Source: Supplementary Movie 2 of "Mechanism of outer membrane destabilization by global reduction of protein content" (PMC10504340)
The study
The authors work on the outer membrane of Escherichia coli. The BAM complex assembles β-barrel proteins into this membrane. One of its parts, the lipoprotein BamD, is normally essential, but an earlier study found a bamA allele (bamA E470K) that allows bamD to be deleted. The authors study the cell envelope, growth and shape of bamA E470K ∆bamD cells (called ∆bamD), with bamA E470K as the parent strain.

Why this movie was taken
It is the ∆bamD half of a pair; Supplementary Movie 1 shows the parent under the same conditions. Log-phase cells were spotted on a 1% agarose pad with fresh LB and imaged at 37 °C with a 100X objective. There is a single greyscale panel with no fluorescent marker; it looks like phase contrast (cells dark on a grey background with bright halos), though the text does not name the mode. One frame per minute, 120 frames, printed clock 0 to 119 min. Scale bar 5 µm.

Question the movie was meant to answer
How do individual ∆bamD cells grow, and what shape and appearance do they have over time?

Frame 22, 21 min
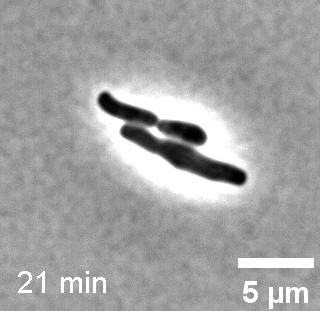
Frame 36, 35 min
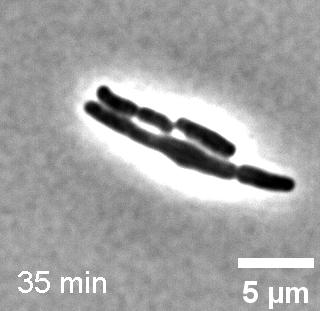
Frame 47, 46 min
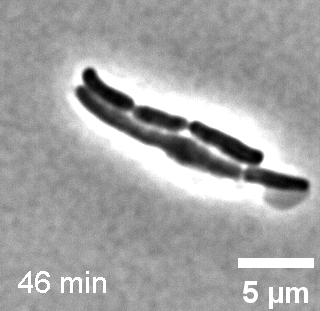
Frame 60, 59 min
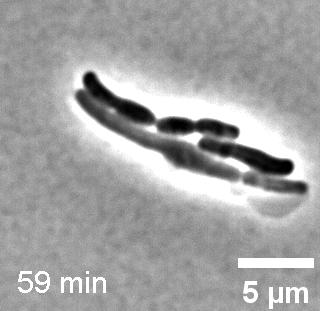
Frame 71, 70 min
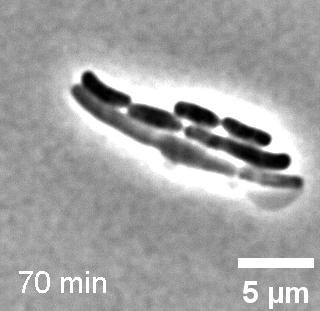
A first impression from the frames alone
Two sisters stop elongating together, minutes before any bleb, but only one of them pales. Seen: at about 39–40 min the filament and its sister rod both stop lengthening. The filament then pales steadily, while the rod stays uniformly dark until its bleb rises at 46 min. Established: growth needs energy, precursors and an intact envelope, and a finished septum separates the two cytoplasms. Inference: something shared, such as a still-continuous periplasm and outer membrane or a defect inherited from the mother, stopped both cells. Loss of cytoplasmic density is then a separate step confined to the filament. Growth arrest before visible outer-membrane detachment would reverse the simple order in which a bleb comes first and death follows.

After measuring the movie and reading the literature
Joined sister cells stop growing before visible rupture
In one pair of joined E. coli sisters lacking BamD, the long cell stopped lengthening and began to pale, and the short one stopped about two minutes later but stayed dark for roughly five more minutes, until a bleb appeared.

What cannot be tested comes first: the movie carries no membrane, periplasm or voltage marker, and it holds one clear dying sister pair. The cause of the arrest is therefore inferred.

In that pair, a bulged ∆bamD filament and the rod being pinched off it both stop growing before any visible bleb. The filament lengthens at 0.43 µm/min and stops abruptly at 39.0 min. The rod, at about 0.08 µm/min, goes flat at about 41 min by two measures. With data to 52 min the lag is 0.8-3.3 min; with pre-bleb data only, it is unresolved (-2.8 to 3.9). The stops are thus within a few minutes, not proven simultaneous. Both measured neighbours keep growing, and background and sharpness do not step.

The order inside the filament was described wrongly. It pales from the minute it stops, or slightly earlier, and its free side narrows. The rod stays dark until the bleb at 46 min. Many of its core pixels are clipped, but unclipped pixels are also steady at 44-45 min.

Two results speak against a simple account. The filament shortens only about 3 % and the rod not at all, although the paper measures about 40 % contraction when ∆bamD cells are lysed (Fig. 4b); loss of turgor is therefore not shown. And a neighbouring cell that stops at 83-84 min, pale at one end and dark at the other, had been paling at that end for thirty minutes while still growing, with no cleft to show two cells. I do not count it as a second pair.

The parent movie shows no paling or bleb, though its sisters were not traced singly; the shock movie cannot test arrest.

My preferred reading, at about 0.45, is an unseen outer-membrane leak in the joined pair, followed by separate inner-membrane failures. It fits the paper's marker data in spent medium and LL-37 work, where outer-membrane leakage halts growth before the inner membrane gives way. Independent stops and a still-shared cytoplasm remain possible. The bleb being late does not reverse the usual order, since it need not be the first outer-membrane damage.

The paper marks these cells as lysed in Fig. 2a at 20-min spacing and does not time arrest or compare sisters. What is left as new is the near-coincident arrest with unlike paling, in 1 pair of 1.

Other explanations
(a) Independent stops, or a weakness inherited from the same mother, nothing shared at the time: about 0.25. For: one pair, different stop times, different paling. Against: only a few minutes apart.
(b) Cytoplasm still shared at 39 min, then sealed: the filament's failure depolarised or drained the rod. About 0.2. For: shallow cleft, ~2 min lag. Against: no density fall seen in the rod before 45-46 min.
(c) Rod arrest is a tracking effect of the sharpening constriction: about 0.07. Against: the edge-based measure breaks at the same minute, and length is flat for 17 min.
(d) Focus, drift or display: about 0.03. Against: stable background and sharpness, neighbours keep growing.
The first reader's 'reversed order' does not follow: a bleb is a late visible sign and cannot date the first outer-membrane damage.

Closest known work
Nearest, opened: PMC5509375. E. coli under LL-37: loss of periplasmic GFP coincides with moderate shrinkage and growth halts; the inner membrane becomes permeable within 5 min with further shrinkage; septating cells are hit earlier. Same: arrest minutes before the inner barrier fails. Differs: added peptide, direct markers; sisters not compared in the passages read.
PMC10504340 (opened, source): same strain and field; lysis marked, not timed.
PMC11612287 (abstract only): complement disrupts the outer membrane before inner-membrane failure.
PMC9111525 (searched inside): Tol-Pal; no matching sequence found.
PMC4801249 (tried, not available).
Left as new: near-coincident arrest with unlike paling in one joined pair of an unshocked mutant.

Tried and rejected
Threshold segmentation merged neighbouring cells; midline tracing was used. The first trace jumped to the upper cells from 46 min and was replaced. Constriction positions before 33 min are unstable and were not used. Leaving out the odd 39 min frame moved the rod break only to 40.7 and left the filament at 39.0. Rejected: exact simultaneity; 'the filament pales only after arrest'; full turgor loss as a shown fact; counting the 83-84 min cell as a second pair; focus or brightness as the cause at 39 min.

